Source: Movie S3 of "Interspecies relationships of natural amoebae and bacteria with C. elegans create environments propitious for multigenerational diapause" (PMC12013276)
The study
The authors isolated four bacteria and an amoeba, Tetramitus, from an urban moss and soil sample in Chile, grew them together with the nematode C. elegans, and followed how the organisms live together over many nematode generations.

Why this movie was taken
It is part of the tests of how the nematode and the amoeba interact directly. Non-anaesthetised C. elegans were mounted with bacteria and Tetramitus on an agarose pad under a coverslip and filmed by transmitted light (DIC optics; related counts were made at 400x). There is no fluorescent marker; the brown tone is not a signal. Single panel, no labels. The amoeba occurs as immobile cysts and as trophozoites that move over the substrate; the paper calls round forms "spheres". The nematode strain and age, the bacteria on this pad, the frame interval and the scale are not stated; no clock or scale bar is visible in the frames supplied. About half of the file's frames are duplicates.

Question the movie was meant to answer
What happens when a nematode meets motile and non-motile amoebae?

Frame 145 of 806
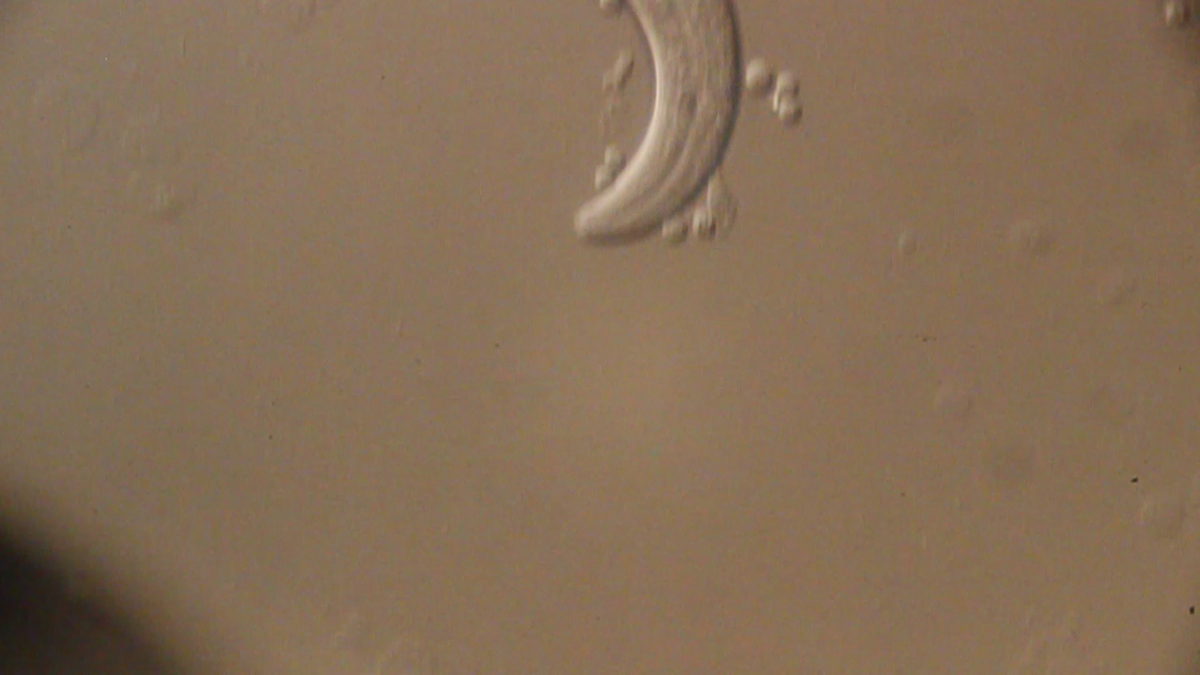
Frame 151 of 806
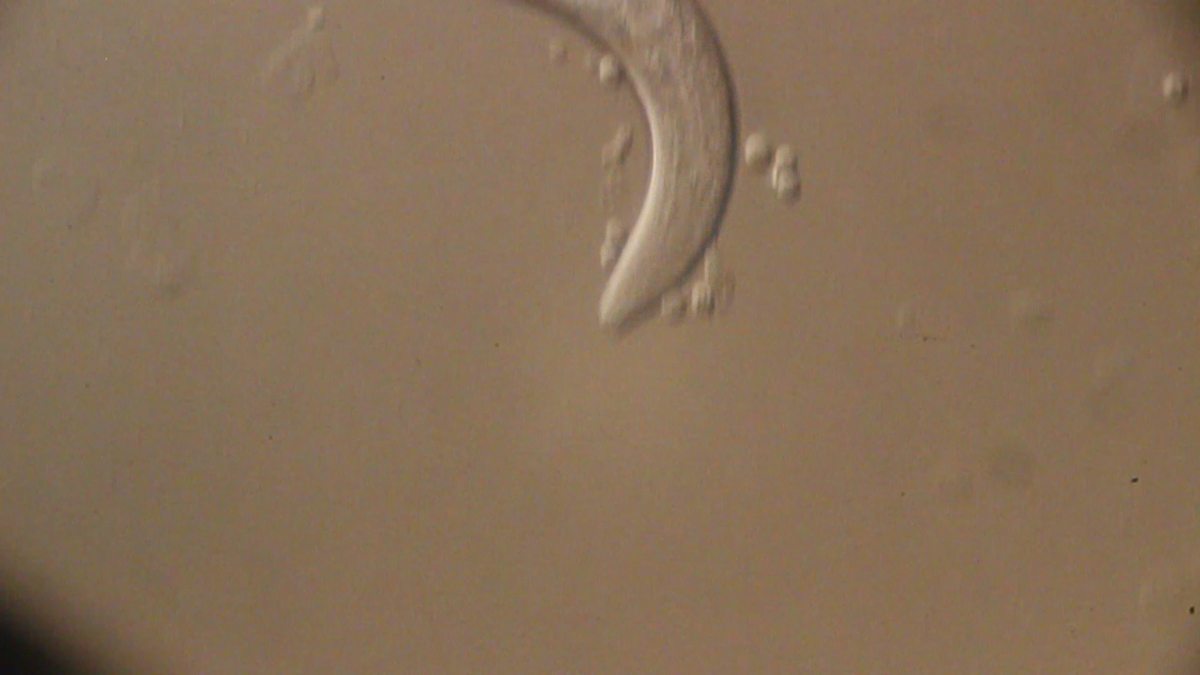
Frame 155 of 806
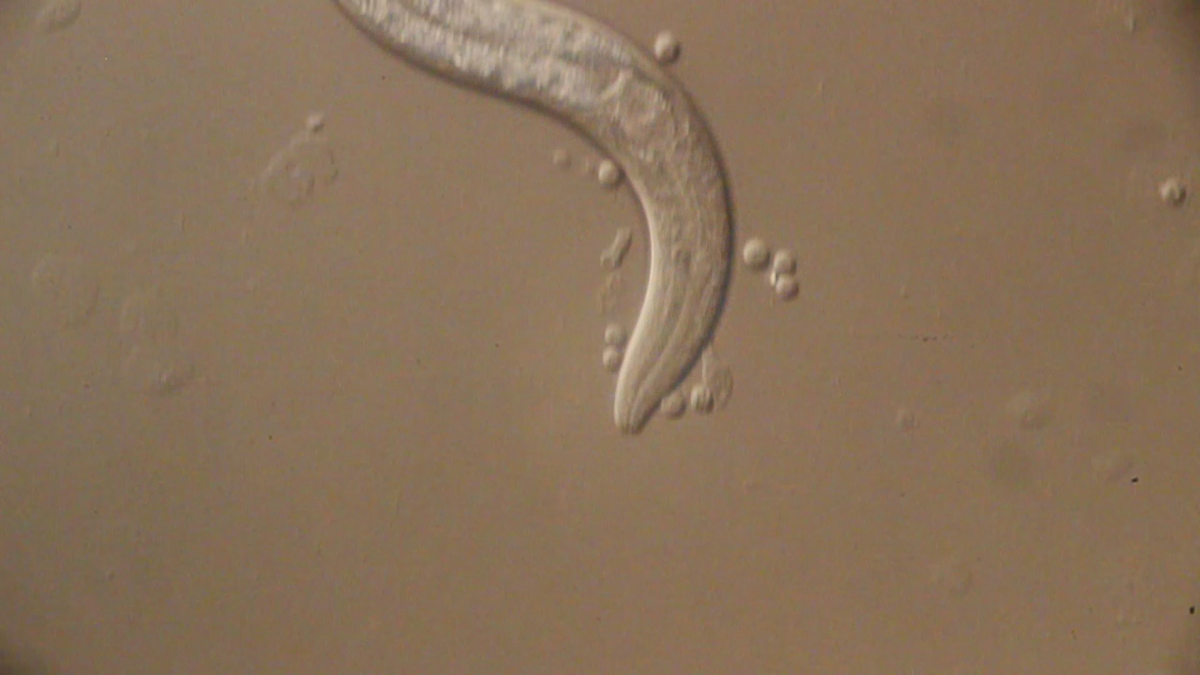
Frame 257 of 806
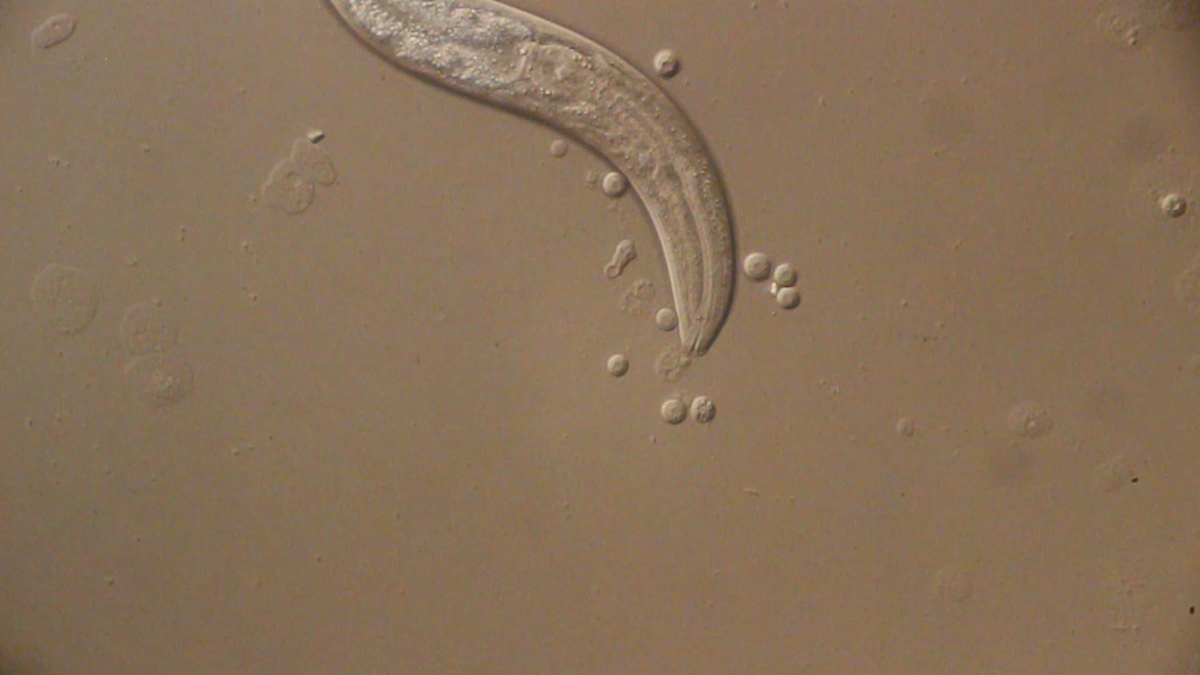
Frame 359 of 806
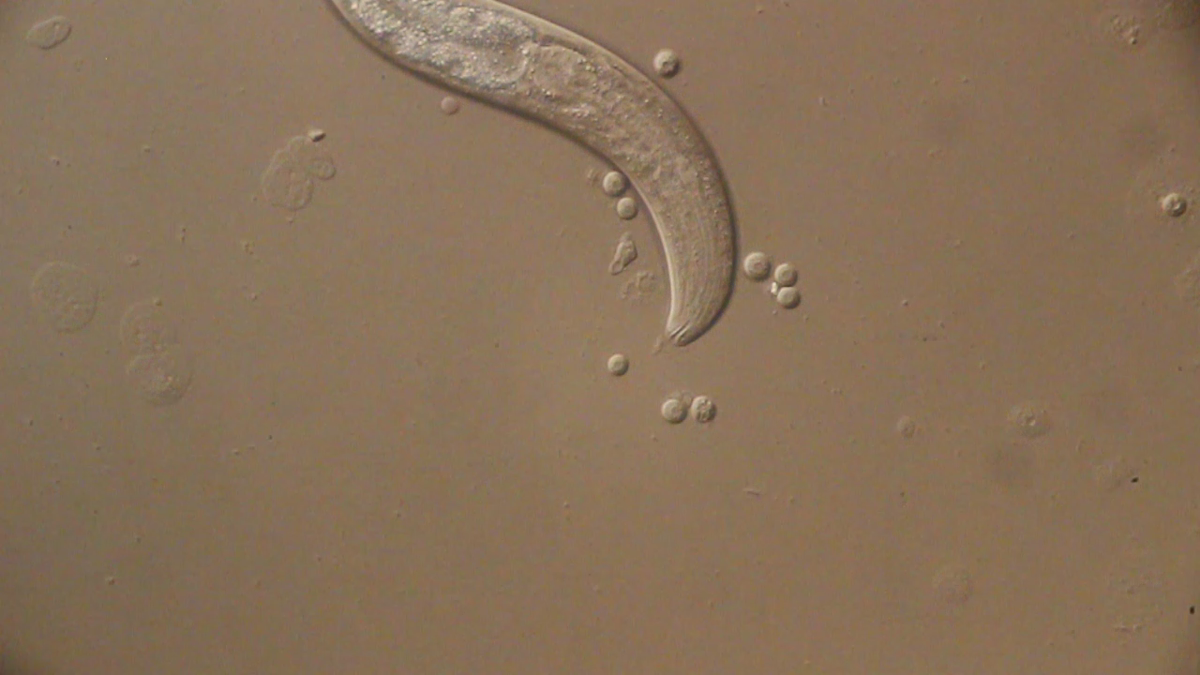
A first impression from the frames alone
One trophozoite fades and then disappears at the pumping mouth, while the round cells next to it do not change. Seen: the cell lies at the lips by frame 207, pales over many frames, and is gone by frame 322 apart from debris. The adjacent smooth and mottled round cells stay put and keep their contrast, so a focus change does not explain the loss. Established: C. elegans feeds by pharyngeal suction on particles small enough to pass its mouth. Inference: a soft amoeba larger than the mouth opening may be ruptured and drawn in piecemeal, so a bacterivore could take protozoan prey too big to swallow whole. Passage down the pharynx was not seen, so part of the cell may have dispersed outside. This is one event.

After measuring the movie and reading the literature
Worm's mouth breaks up a soft amoeba
A nematode's lips hit a crawling amoeba, which rounds up, pales to a ghost and then disappears in steps at the worm's mouth while tough round cells nearby stay intact; the paper already reports from this movie that crawling amoebae are eaten and cysts are not, but does not describe the break-up.

What cannot be tested comes first. No material was followed down the pharynx, no pumping-defective worm was filmed, and nothing is labelled. Suction and swallowing are therefore inferences.

What is seen is firm. In Movie S3 a trophozoite is elongated and intact until the head sweeps onto it at 203-205, and is rounded at 207. Its texture falls from 11.7 to 6.8 in about 12 file frames while three neighbouring round cells stay flat; a noisier relief measure agrees. Sharpness of the adjacent pair is steady, so this is not focus. A ghost then lasts about 90 frames. The first reader's gradual paling is better described as fast loss, long ghost, abrupt removal. A knob on the ghost is at the lips at 285-287 and gone at 289; the outline goes between 305 and 309; one vesicle shifts to the lips but remains outside, and debris is left.

Counts are small. Of three trophozoites that I identified as touched by a mouth, two broke up: this one and one in S4, which left a plume outside at 57-59. The third, in S4, became a bright sphere and survived to 745. Of three round cells touched in S3, none changed. The round cells beside the event were not at the mouth at the time, so they control focus rather than resistance. Untouched elongated cells stayed intact, and an untouched ghost-like cell did not vanish, although two untouched cells lost contrast slowly.

The best reading is that worm contact broke the cell and that part of the remains was taken in. The worm as cause is likely (about 0.9), partial uptake fairly likely (0.7), suction as the force little better than even (0.55). The chief rival is rupture by pushing under the coverslip, with most contents lost outside (0.25); the S4 plume and the leftover debris speak for it.

The central biology is in the source paper. It says that nematodes readily ingest trophozoites but not cysts, citing this movie, and Fig. 7C shows about two thirds of trophozoites dead after encounter and most spheres unchanged. It also proposes suction. Fig. 1 and the text of Figs S1-S6 add nothing on the event. Nematodes feeding on amoebae is older knowledge: two papers that I opened credit a 1996 study that I could not open. What is left is a detail: in two cases the cell broke outside the mouth, so 'dead' in Fig. 7C need not mean 'eaten'. Dye-filled amoebae with normal and pumping-defective worms would decide.

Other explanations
1) Rupture by the pushing head under the coverslip, contents mostly dispersing outside and little eaten: about 0.25. For: rounding coincides with a fast head sweep (203-207); S4 plume; debris at 327-341. Against: knob and ghost vanish at the lips. 2) Out of focus or hidden by the head: below 0.03. Against: neighbours flat, site empty after the head leaves. 3) Spontaneous lysis: about 0.05. For: untouched elongated cell falls 12.5 to 10.7 and untouched pale cell 4.0 to 2.3 over 213-309 (discs fixed while these cells shift slightly), so a slow drop occurs without lip contact. Against: the event is much faster, starts within frames of contact, and has an S4 parallel. 4) Protective rounding, the authors' proposal: fits 205-209 and the S4 survivor, not the later loss of relief in S3.

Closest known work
Nearest opened: PMC12013276 (the source, opened in passages). Same: same movie, trophozoites taken and cysts not, suction invoked. Left as new: only how the cell goes (break-up, ghost, stepwise removal, spillage), in 2 of 3 touched cells. PMC6160129 (opened in passages) and PMC12333613 (opened in passages): both cite a 1996 study in which nematodes feed on Dictyostelium amoebae; PMC6160129 names C. elegans and says multicellular stages are protected by a sheath. Same: soft amoebae eaten, protected stage spared; differs in species, with no account of the mouth event in the passages read. PMC39369 (that 1996 study): not opened, not in the open collection, so it may already describe how the cell is taken. Other search hits: titles and abstracts only, none on amoebae breaking at a nematode mouth.

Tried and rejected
Focus change (pair gradient steady). Repeated frames (no identical successive kept frames). First fixed-window contrast, misplaced. Area segmentation and S4 window SD, contaminated. Fixed-disc values for the lobed and oval S3 cells, where the disc missed the cell; only the pictures are used. Frame 201 values for untouched cells, overlap with other objects. Following food down the pharynx by eye: not possible. PMC39369 could not be opened.

